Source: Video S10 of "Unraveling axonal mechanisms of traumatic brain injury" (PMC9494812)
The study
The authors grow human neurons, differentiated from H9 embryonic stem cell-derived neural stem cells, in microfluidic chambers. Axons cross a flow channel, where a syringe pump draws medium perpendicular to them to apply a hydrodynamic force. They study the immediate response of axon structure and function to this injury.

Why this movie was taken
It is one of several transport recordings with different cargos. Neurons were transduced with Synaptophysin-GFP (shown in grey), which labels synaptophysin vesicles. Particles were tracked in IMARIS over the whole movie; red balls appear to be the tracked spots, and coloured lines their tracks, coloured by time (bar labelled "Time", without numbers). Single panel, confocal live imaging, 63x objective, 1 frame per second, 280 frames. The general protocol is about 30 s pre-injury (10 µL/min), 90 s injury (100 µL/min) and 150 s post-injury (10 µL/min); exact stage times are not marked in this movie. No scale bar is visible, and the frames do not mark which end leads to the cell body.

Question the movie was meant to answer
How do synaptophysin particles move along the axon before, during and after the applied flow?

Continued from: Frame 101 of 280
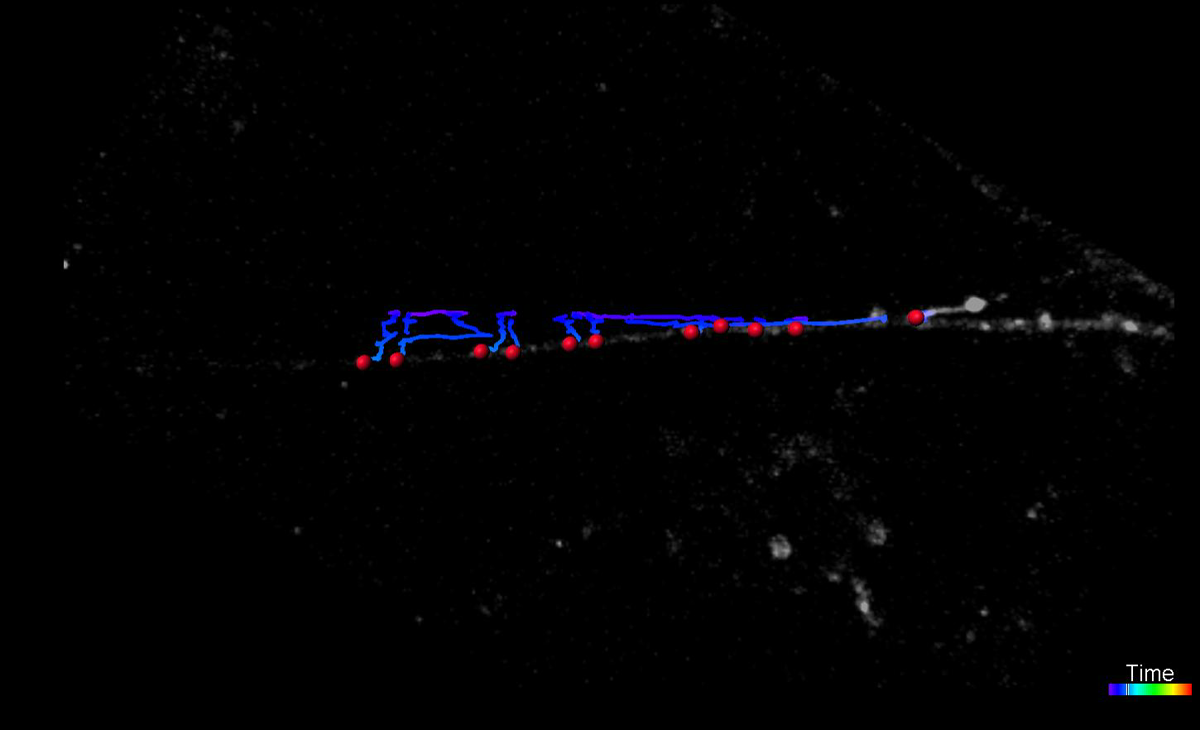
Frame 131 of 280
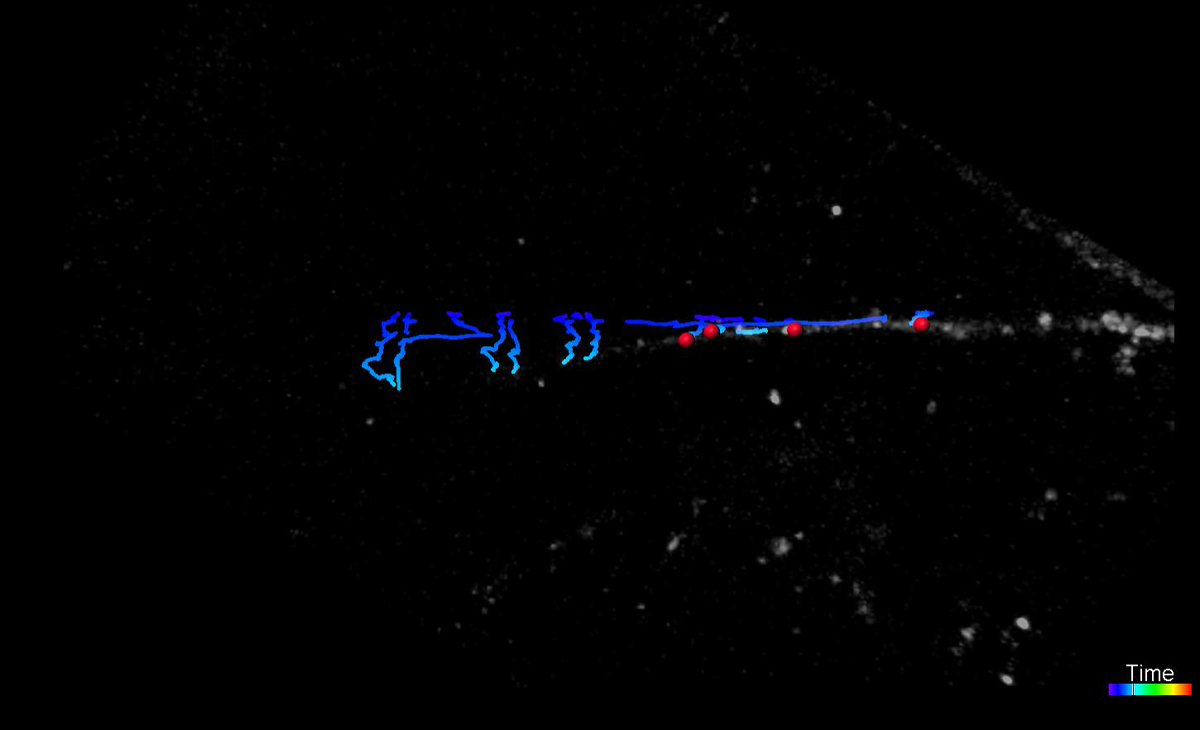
The axon gives way in a short lurch, then keeps sagging slowly under the sideways load. Between about 104 and 107 s the stretch around the cluster drops quickly and its shaft slides toward the far end, undoing much of its earlier lengthwise slip, as if an attachment or slack had let go. The bow then deepens more gently and has not sprung back by 131 s, past the nominal end of flow at 120 s: the force may persist, or the axon may be creeping.

At the far end, the bulb swings in and lies down on the shaft between about 104 and 120 s, its stem already in contact there. Drag probably presses the two together, perhaps helped by the shaft-to-shaft adhesion that zippers other axons (PMC5478281).

Synaptophysin carriers make only short moves. The outermost one shifts toward its partner's place first with the sliding shaft, then a little more on its own by about 112 s. The gap near the cluster narrows during the same lurch, which argues against permanent local stretch. Long-range transport looks quiet.

Between 128 and 131 s several remaining tracks end while off-axon patches change across the field, so a focus shift, not cargo loss or breakage, probably explains the vanished stretch.

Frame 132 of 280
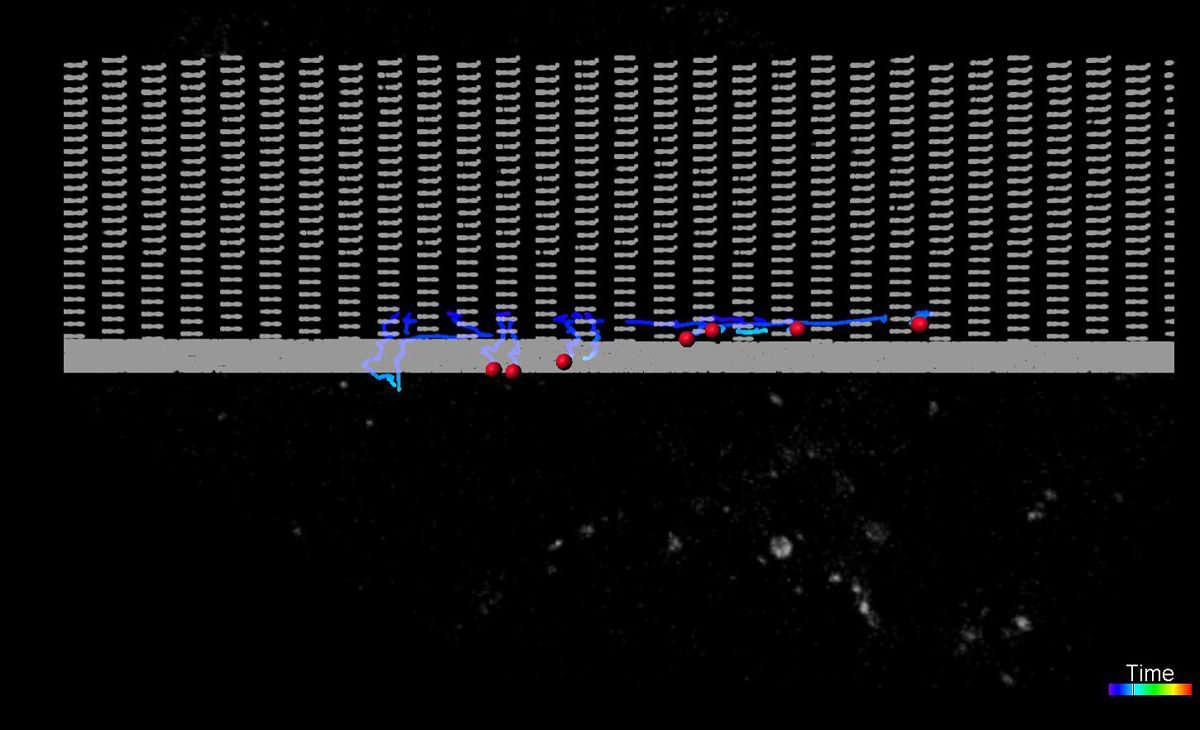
The axon's own state cannot be read this second: another sharp-edged acquisition fault, like those at 84 and 100 s, hides its synaptophysin signal. Nothing here indicates vesicle release or axon breakage.

Three carriers lost by 131 s are marked again beside the former central cluster, almost exactly where their tracks had stopped on the bowed shaft. This weakly favours parked cargo that dropped out of detection over cargo that left, though with the signal masked the tracking may simply have bridged a gap. The outermost pair remains unmarked, so its fate is open. The four carriers toward the far end stay within a small jitter, with no run.

Off-axon patches hold their positions but change in brightness and sharpness, some fading while others become crisper. That supports the focus shift proposed at 131 s, possibly from a pressure change as flow altered. Whether the axon is recoiling or transport is resuming remains unknown.

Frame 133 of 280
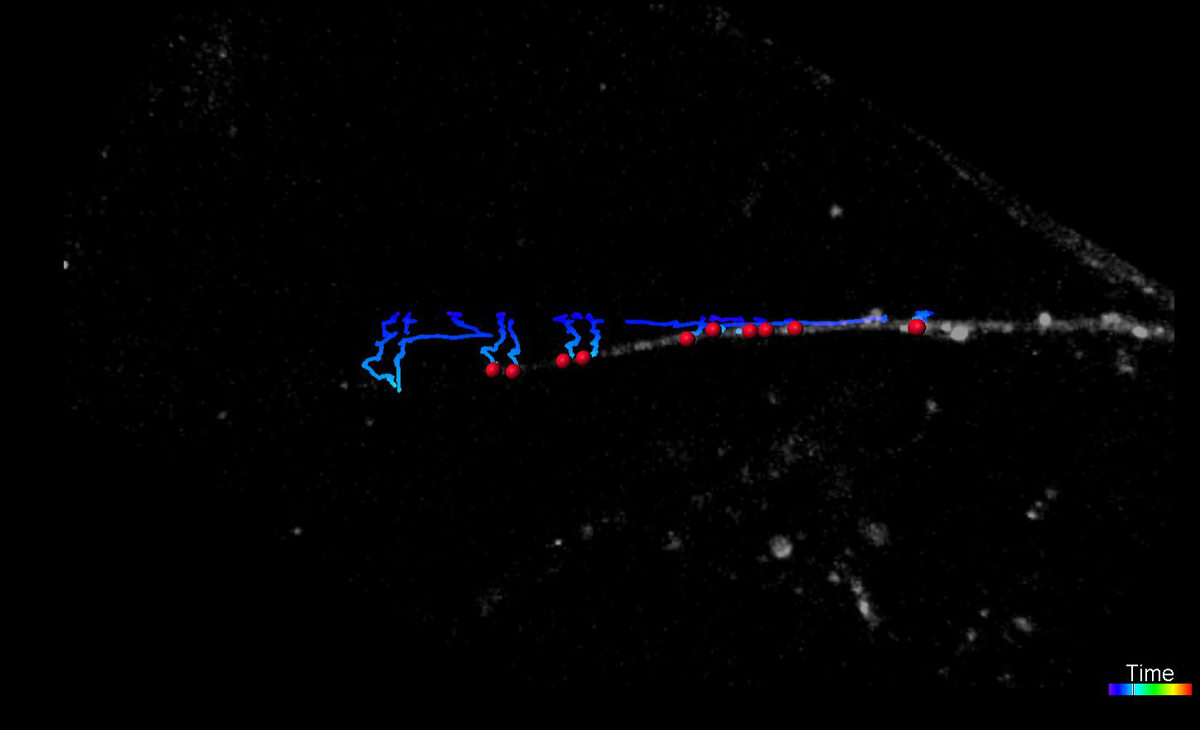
The axon comes through this signal failure still bowed to the same side, with no recoil visible in one second even though the nominal end of flow has passed. Its labelled shaft runs continuously from the beaded far segment toward the former cluster, then fades gradually beyond the carriers there. A tapering fade fits a shaft tilting out of focus better than a clean break, where I would expect a blunt end or a freed piece swinging downstream, but continuity of the unseen stretch is unproven.

Tracked synaptophysin carriers stay within a small jitter, so none is making a run. Three more spots are marked on the shaft, one beside the cluster's carriers and two between parked ones farther along. They probably represent parked cargo detected again, which strengthens the case that earlier losses were partly detection failures. The outermost pair is still unmarked. Motors may be quiet or cargo well tethered; one second cannot distinguish these.

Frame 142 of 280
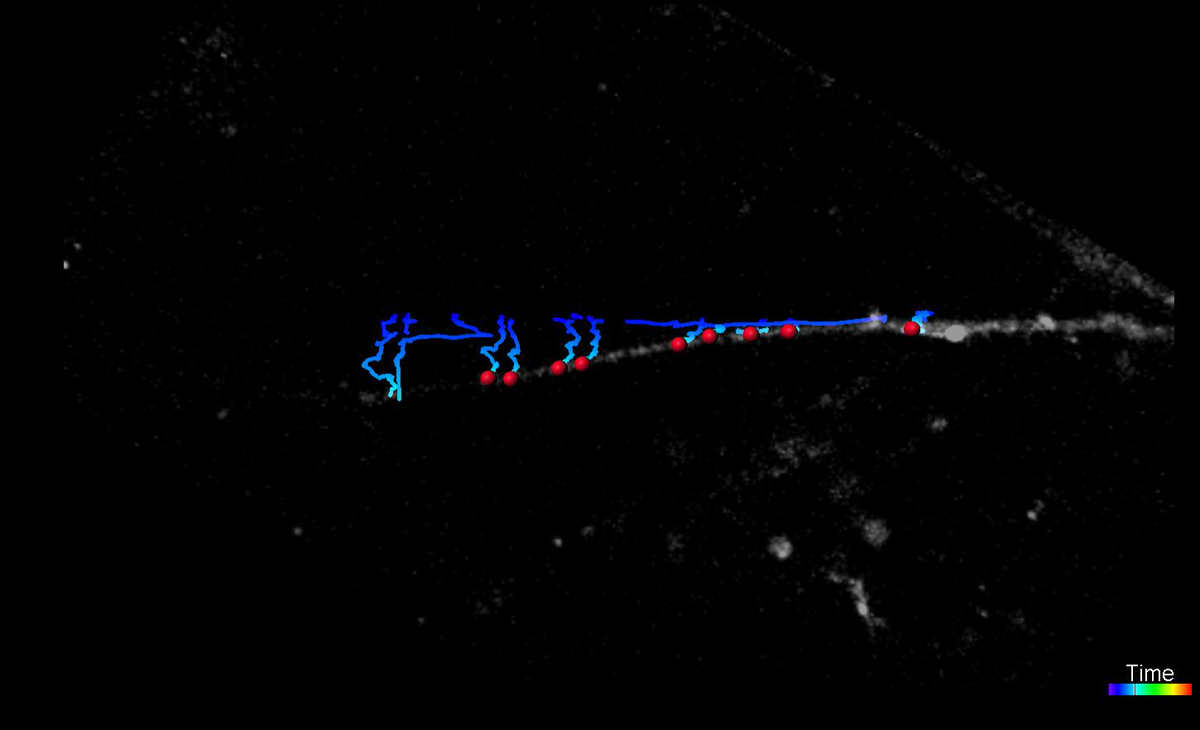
The axon is still being drawn in the flow direction rather than recoiling. Its bow deepens slightly, most beside the former cluster's carriers and hardly at all near the far end, while off-axon patches keep their positions. Either some drag persists beyond the nominal 120 s, or the axon and its attachments are creeping under remaining tension.

The shaft beyond the cluster, which had faded at 133 s, can be faintly traced again, and one member of the outermost pair is briefly marked on it. This strengthens the case for a focus change over breakage there.

The bright far swelling, with its thin labelled link to the neighbouring carrier, is probably the same stemmed bulb that approached from the upstream side: it now sits at the downstream edge of the shaft. Swinging across in the direction of the bow is what a tethered side process would do while drag continues, so it need not be a new swelling of the axon.

No synaptophysin carrier makes a long run. Most also slip slightly lengthwise away from the far end, more in the sagging stretch, as expected if the shaft is pulled into the bow. Several spots vanish at 139 s or just before and return by 141 s in nearly the same places, so detection lapsed while cargo stayed parked.

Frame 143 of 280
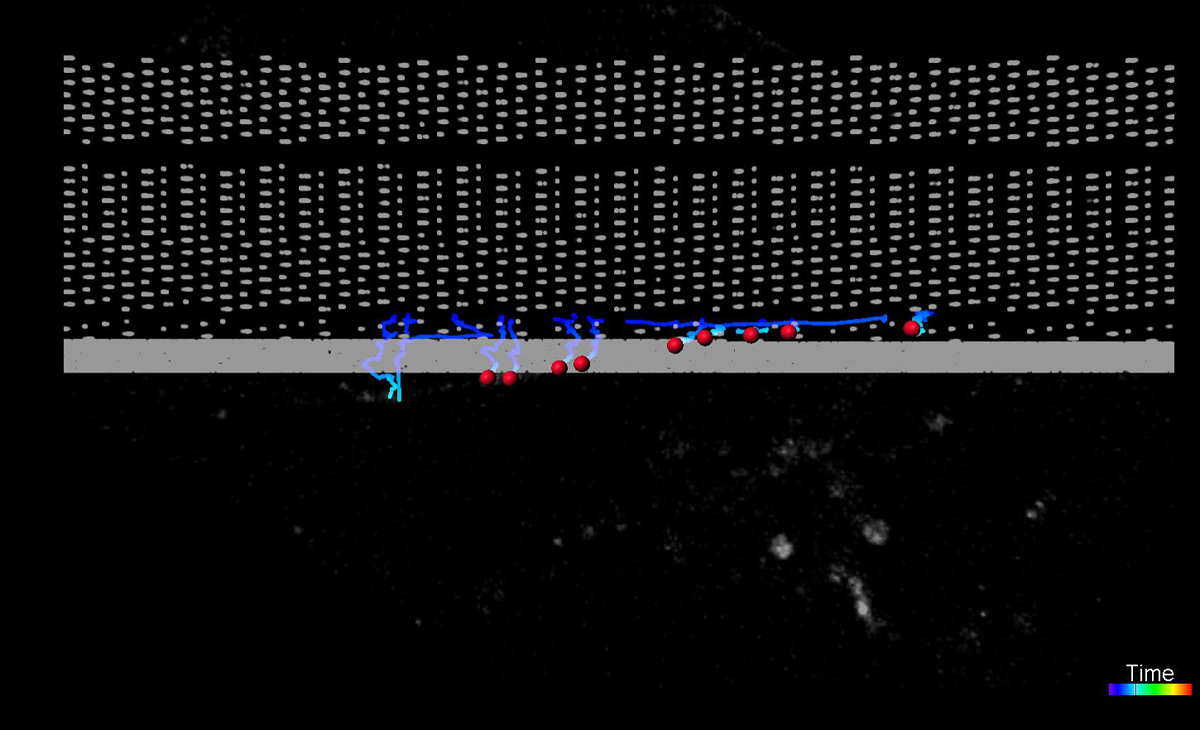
The axon is still bowed and shows no recoil this second. Another acquisition fault like the earlier ones hides most of its synaptophysin signal, but the sagging stretch beyond the former cluster's carriers lies clear of the band, and its faint labelled puncta stay where they were at 142 s. That is real signal rather than interpolation, so at least this part of the shaft has neither sprung back nor broken away, and drag or slow creep still seems to hold it displaced.

All nine tracked carriers remain marked and none makes a run. Two neighbouring carriers midway along the shaft shift slightly away from the far end, the same direction as the recent lengthwise slip, but the step is near the usual jitter and their signal is masked, so it cannot be assigned to a motor or to axial pull. The second member of the outermost pair is unmarked again, although labelled cargo persists nearby, so this is probably lapsed detection rather than departure.

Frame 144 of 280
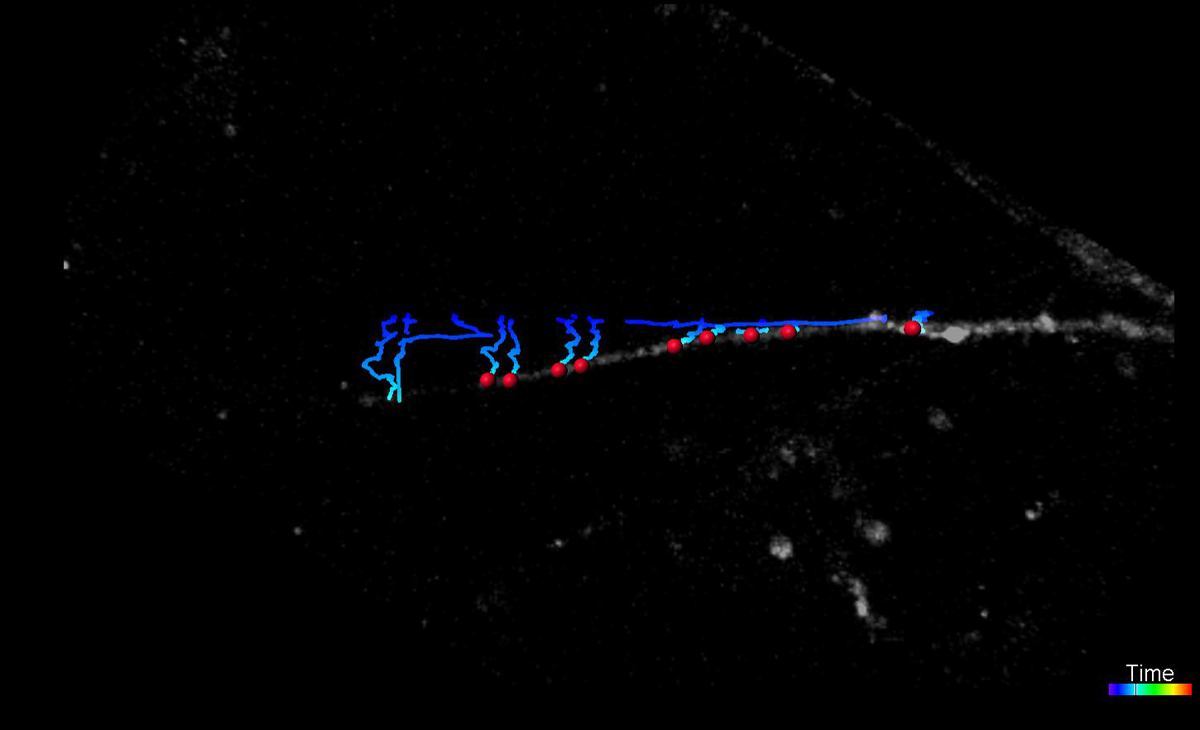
The axon is still bowed and shows no recoil as its synaptophysin signal returns. Its labelled shaft runs without a visible gap from the bright far swelling to the carriers of the former cluster, then continues as faint puncta toward the outermost stretch, so the latest signal fault hid no break. Carriers in the sagging stretch sit very slightly farther along the flow direction while those near the far end hold still. That fits the slow creep seen up to 142 s, but the step is close to jitter.

All nine tracked synaptophysin carriers stay parked. Of the two midway carriers that shifted slightly at 143 s, one has moved back toward the far end and the other has barely moved, so their step was probably localisation error rather than motor stepping or axial pull. Cargo tethering seems to survive the bend, but one second cannot tell stalled motors from ordinary pausing.

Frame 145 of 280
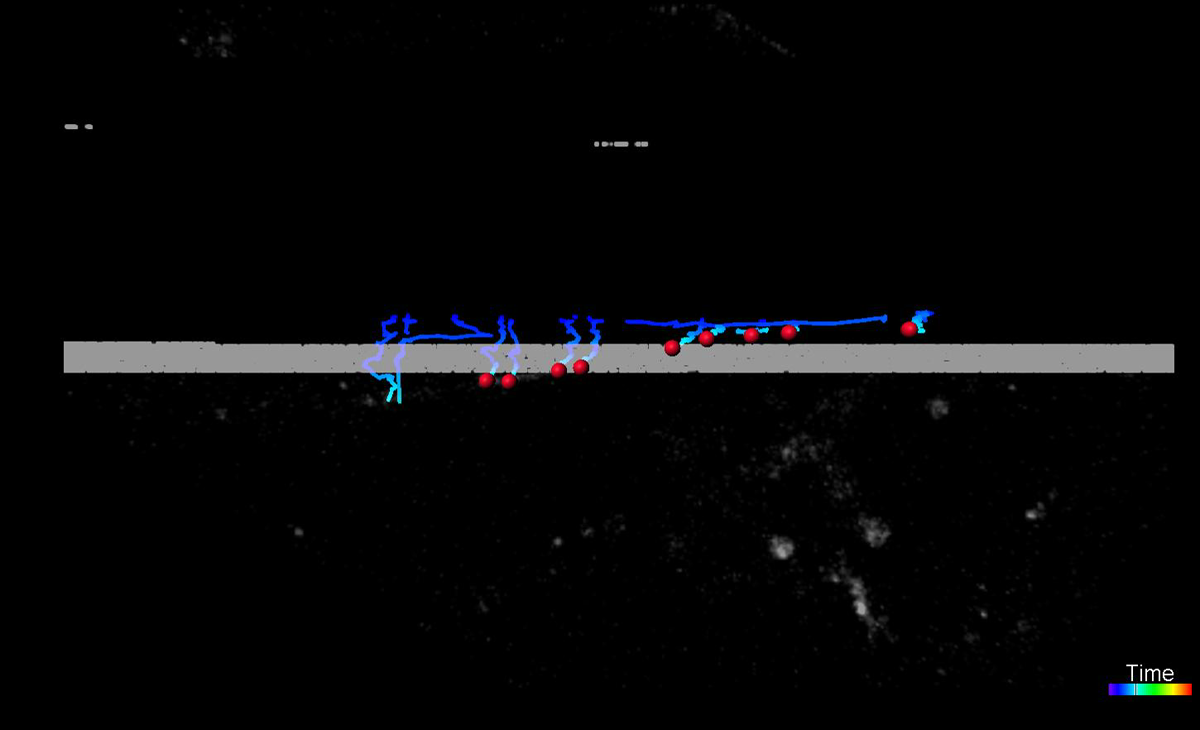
The axon shows no readable change this second, because another sharp-edged acquisition fault blanks or covers most of its synaptophysin signal. Only the most displaced, outermost stretch lies clear of it. There, faint labelled puncta persist close to their 144 s positions, so this part of the shaft has probably neither recoiled nor been swept away. The unmoved off-axon patches downstream argue against drift hiding a rebound.

All nine tracked synaptophysin carriers stay parked. The two carriers of the former cluster, now just clear of the band, hold their place on the bow. The carrier beside the far swelling and the one at the start of the sagging stretch shift slightly away from the far end, as in the earlier lengthwise slip. However, both steps are within jitter and their underlying signal is missing, so neither motor stepping nor axial pull can be inferred. Whether transport resumes after the nominal end of flow remains open.

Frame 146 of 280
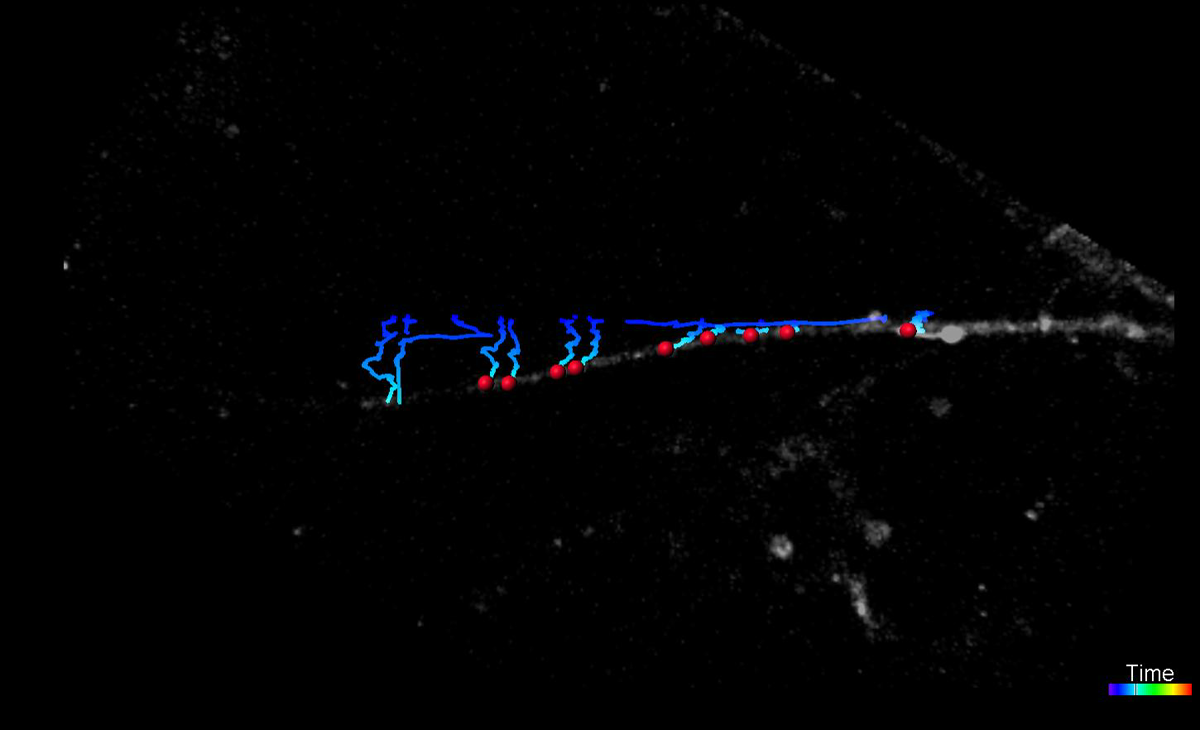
The axon is still bowed and shows no recoil now that its synaptophysin signal is back. Its labelled shaft can be followed from the far swelling, past the carriers of the former cluster, to faint puncta near the outermost stretch, so the latest fault hid no visible break.

None of the nine tracked carriers makes a long run, but all hold still or slip away from the far end. The carrier at the start of the sagging stretch moves most, its second step in that direction, and the inner member of the midway pair closes on its partner. Because neighbours move much less, this is not uniform sliding of the shaft. Slow motor-driven creep or uneven axial pull could explain it, though the previous positions came from masked signal.

The far swelling remains thinly linked to its neighbouring carrier. Its flat brightness suggests display saturation, so cargo build-up there cannot be judged.

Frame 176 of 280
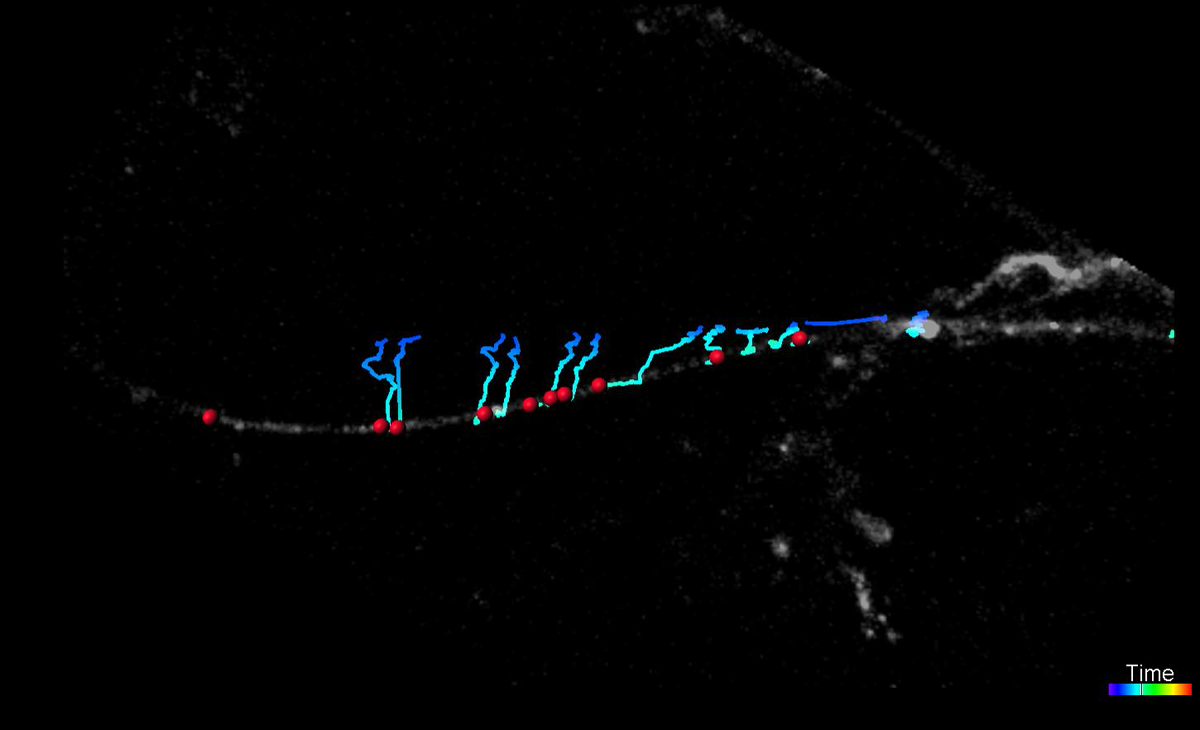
The axon gives way quickly again, then seems to start recoiling. From 146 to about 156 s its bow deepens faster than before, adding roughly a third of the peak displacement, while the far swelling shifts along the shaft toward the bow, so drag probably outlasts the nominal flow period or a far attachment slips and feeds in slack. The sag levels off by about 161 s, and the former cluster's carriers then rise slightly.

During the same fast sag, a large synaptophysin-rich mass spreads in from the upstream field edge beside the far segment. It appears as an arch from about 148 s, is fully bright by about 163 s and sends faint strands toward the swelling. It is probably neighbouring neurites or a growth cone carried in by flow, and its pull could have loosened the axon, though this is a guess.

One carrier, from the start of the sagging stretch, moves steadily away from the far end, past the places of parked neighbours, and continues after the bow stops deepening. Slow motor-driven transport is therefore likelier than axial pull. At 176 s the outermost stretch comes back into focus as a continuous arc climbing to its far side, with the outer pair still together, so it had not broken.

